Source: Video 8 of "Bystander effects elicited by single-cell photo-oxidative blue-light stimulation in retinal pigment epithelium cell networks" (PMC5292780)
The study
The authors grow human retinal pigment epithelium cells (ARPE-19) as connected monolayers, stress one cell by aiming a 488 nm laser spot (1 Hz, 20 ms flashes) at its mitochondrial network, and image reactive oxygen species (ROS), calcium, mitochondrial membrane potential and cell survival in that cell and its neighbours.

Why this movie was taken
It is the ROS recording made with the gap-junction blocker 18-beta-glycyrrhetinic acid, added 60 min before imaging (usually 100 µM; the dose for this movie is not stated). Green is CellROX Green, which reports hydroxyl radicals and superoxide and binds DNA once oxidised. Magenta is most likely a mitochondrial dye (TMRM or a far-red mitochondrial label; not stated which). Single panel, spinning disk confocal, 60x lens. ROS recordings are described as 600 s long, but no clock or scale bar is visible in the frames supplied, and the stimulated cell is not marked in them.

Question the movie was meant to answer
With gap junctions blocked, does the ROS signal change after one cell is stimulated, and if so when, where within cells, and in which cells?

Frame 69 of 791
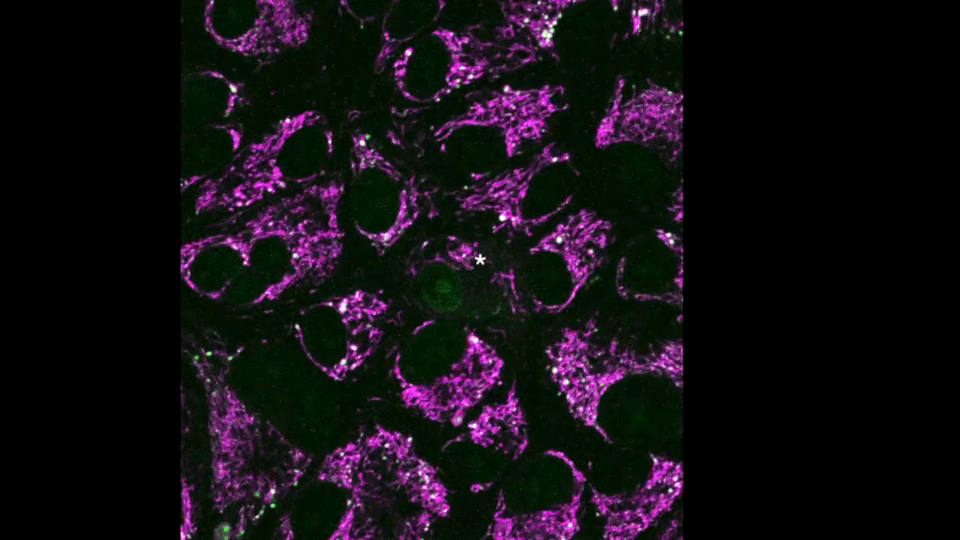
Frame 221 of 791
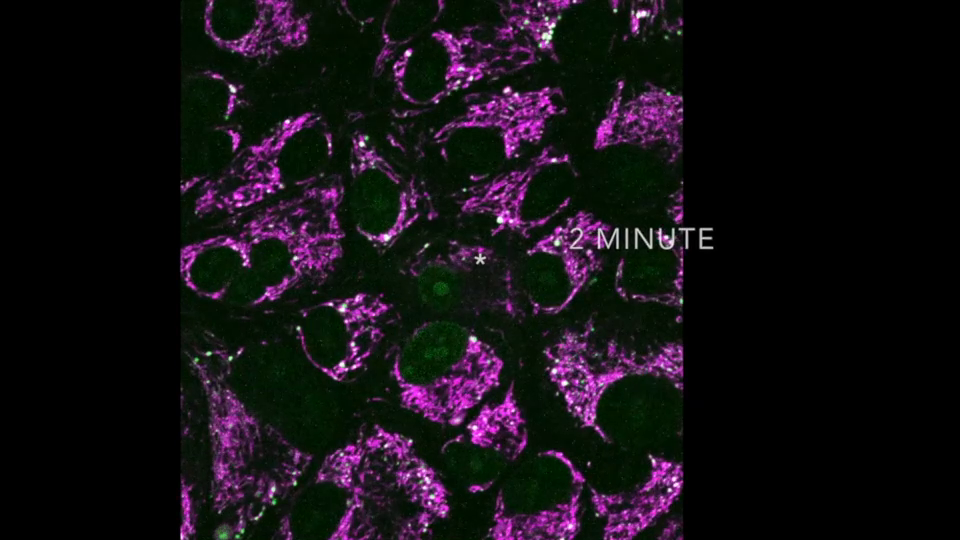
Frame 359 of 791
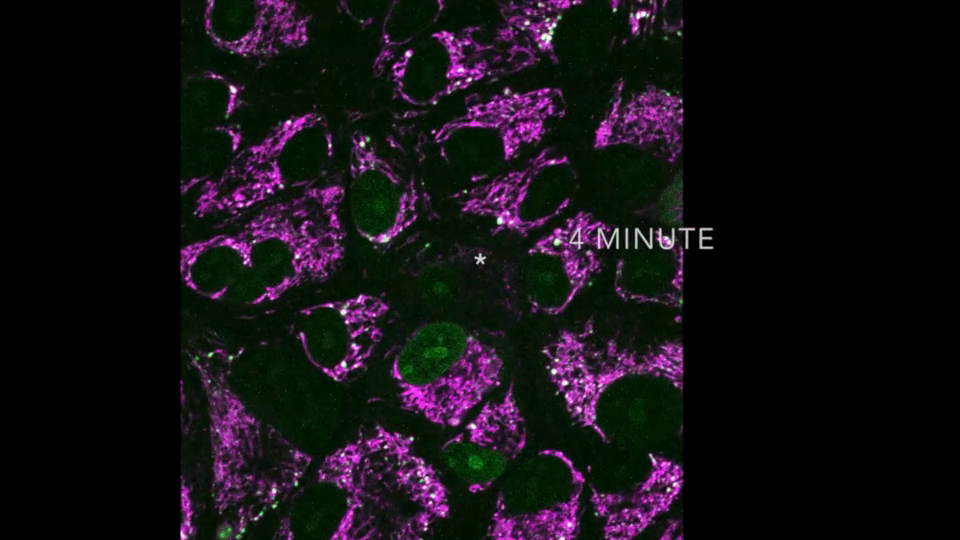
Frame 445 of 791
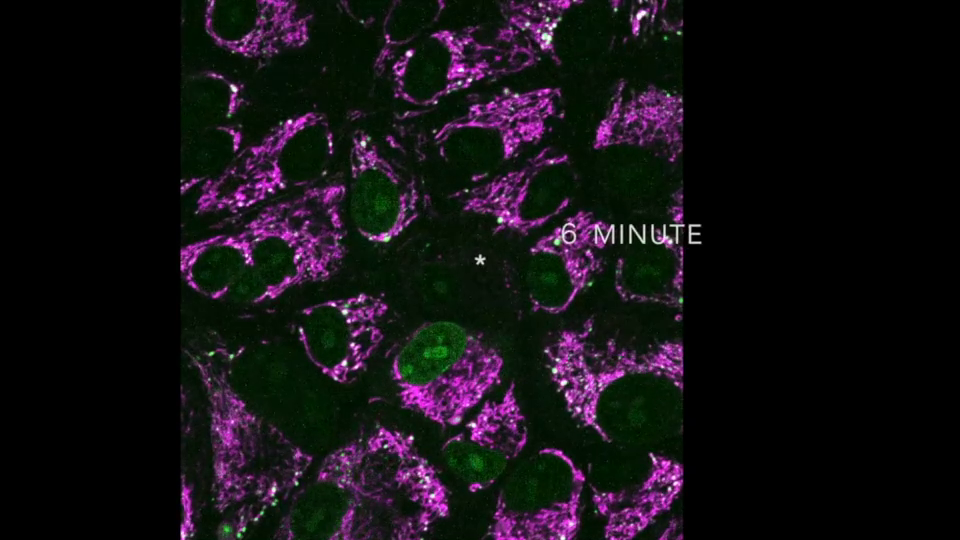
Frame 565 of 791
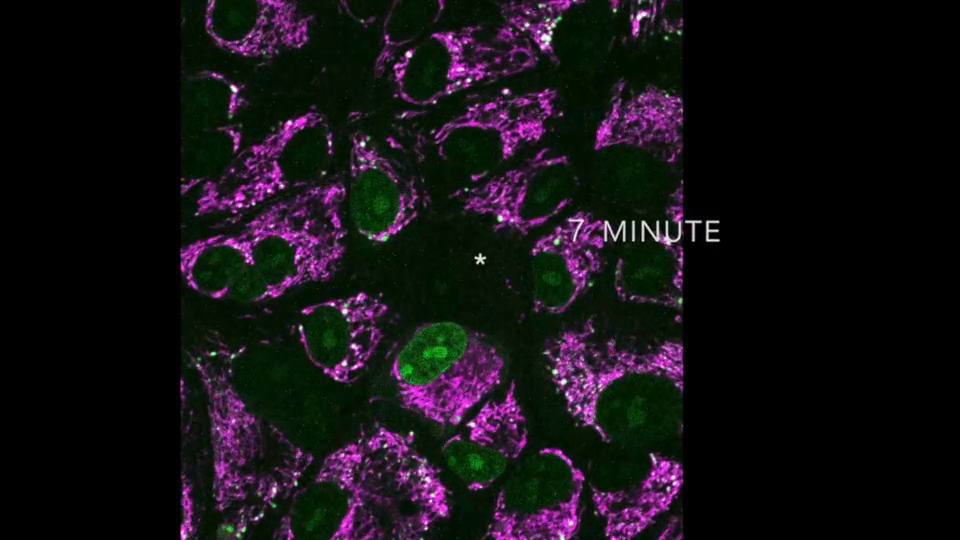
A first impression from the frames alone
Whole-network mitochondrial flicker in an unstimulated cell leaves a lasting nuclear CellROX mark. The network dissolves into cytoplasmic haze at about frame 317, nuclear CellROX is strong by frame 339, and the network has largely re-formed by frames 359-362 while the nucleus stays bright. Mitochondrial dyes of the potential-sensitive kind and cationic oxidised probes redistribute on depolarisation, so part of the nuclear jump is probably released probe and not new ROS. If so, nuclear CellROX acts partly as a record of past depolarisation. Transient permeability-transition opening is a guess.

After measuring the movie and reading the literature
Mitochondrial blackout coincides with sudden nuclear ROS-dye signal
In six of seven brief losses of mitochondrial stain seen in cells that were not targeted by the laser, the cell's nucleus suddenly brightened for the green 'oxidative stress' dye, and in the clearest case part of that brightness stayed, so a sudden bright nucleus may reflect dye released from mitochondria and not only new oxidants.

No experiment in this paper separates dye release from new ROS, so the cause below is inference; the movements of the two dyes are what is seen.

A cell that was never targeted loses its mitochondrial stain for about half a minute and gets it back, and its nucleus comes out brighter for CellROX. In the second cell below the target, network texture falls from 65 to 18 grey levels and is near 61 again by frame 371, while the cell above and the whole field stay flat. Nuclear green rises from 33 to 65, beginning after the network starts to dissolve, then settles at 53, about 12 above drift. The mark lasts, but only in part.

I counted seven reversible dips in untargeted cells with the nucleus in view, in six cells and two movies. Six had a nuclear rise: this cell, one strand in the first neighbour, two in a lower-left cell, and two neighbours in Video 7. One did not: an upper cell lost part of its network for about 20 frames and its nucleus stayed on drift. A gain outlasting drift was clear in three of the six; the lower-left cell's first event left none.

The best evidence for release is small in number. In the focal cell and the strand, mitochondrial green fell and cytoplasmic green rose; on recovery the focal cell regained nearly all magenta but not all green. The nuclear rim facing the strand brightened first. Yet in both Video 7 cells mitochondrial green did not fall, and the focal nucleus later gained six units with no network loss. The nucleus also gains more than mitochondria visibly lose, so DNA-enhanced brightness, new oxidation, or both are needed. Most nuclei ramp slowly without flicker, and late network loss in the first neighbour barely changed its nuclear slope. Permeability-transition opening is untested and the magenta dye unidentified.

The paper reports that CellROX 'shifted' from cytosol to nucleus and reads it as spreading ROS; it shows TMRM depolarisation with calcium, and nearly flat secondary cells under blocker. The video snapshot and supplementary page 2 add nothing on this. Nearest opened work, on hydroethidine-type probes, already says that oxidised products move to the nucleus and brighten on DNA (PMC6278870), and light-induced flicker is known (PMC4244163). What is left is the live link for CellROX Green, seen in six of seven dips. It is a new case of a known kind and a caution for timing ROS spread. Test: an uncoupler pulse and washout in preloaded cells, with and without scavenger.

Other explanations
1. New ROS made during the dip oxidises fresh probe (ROS-induced ROS release): about 35% as main cause, about 60% as a contributor. For: (c), (d), and nuclear steps without network loss (b). Against: fall and incomplete return of mitochondrial green in F and the strand. Rim-first signal fits both.
2. Permeability-transition opening as the trigger: about 45%, untested; calcium-driven depolarisation is the alternative, also untested here.
3. Focus, movement or splice: under 3%.
4. Magenta bleed-through: under 5% for the nuclear gain (nuclear magenta 5-13 levels); could explain part of the mitochondrial green dip.
5. Phototoxicity of imaging with the mitochondrial dye as trigger: about 20%; the paper says imaging alone changed neither CRG nor TMRM, but shows no such CellROX movie.

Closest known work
Nearest opened: PMC6278870, MitoNeoD (passages): oxidised hydroethidine-type products relocate to the nucleus, intercalate and brighten 10- to 40-fold, and FCCP releases mitochondria-held MitoNeo products. Same principle, different probe. Left as new: single-cell reversible dips followed live, with CellROX Green rising in the nucleus in 6 of 7.
PMC4244163 (passages): light-induced reversible TMRM flicker domains in myotubes; no ROS probe or nuclear mark.
PMC5292780 (source, passages): same movie, shift noted, link not made.
PMC10927726 (passages): nuclear CellROX Green in damaged sperm; static.
Abstracts only, not opened: PMC10627182 MitoView 633 follows potential; PMC8278022 transient depolarisation and ROS; PMC3981180, PMC5331265 flashes with potential drops.
No paper found in 8 searches joining reversible mitochondrial dips to nuclear CellROX Green.

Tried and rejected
Focus, splice, exposure: rejected. Tile search for dips also hit caption and star (discarded), and missed the upper-cell partial dip, which I found from a hand-placed trace and then inspected, so the list of 7 may be incomplete. My first draft said that texture collapsed in Video 7 neighbour A at frame 43; on the original mask SD did not fall (15 -> 13 -> 14), only mean magenta did, and a tighter region gives SD 15 -> 11; network loss is clear by eye. 'Every abrupt jump has a collapse' rejected: F at 661-681. 'Always lasting' rejected: lower-left first event. Video 7 haze after frame 99 is caption-contaminated, unused. The same tile search in Video 3 found no comparable whole-network dip away from the target and caption, but that movie has calcium dye, so it is not a CellROX control.

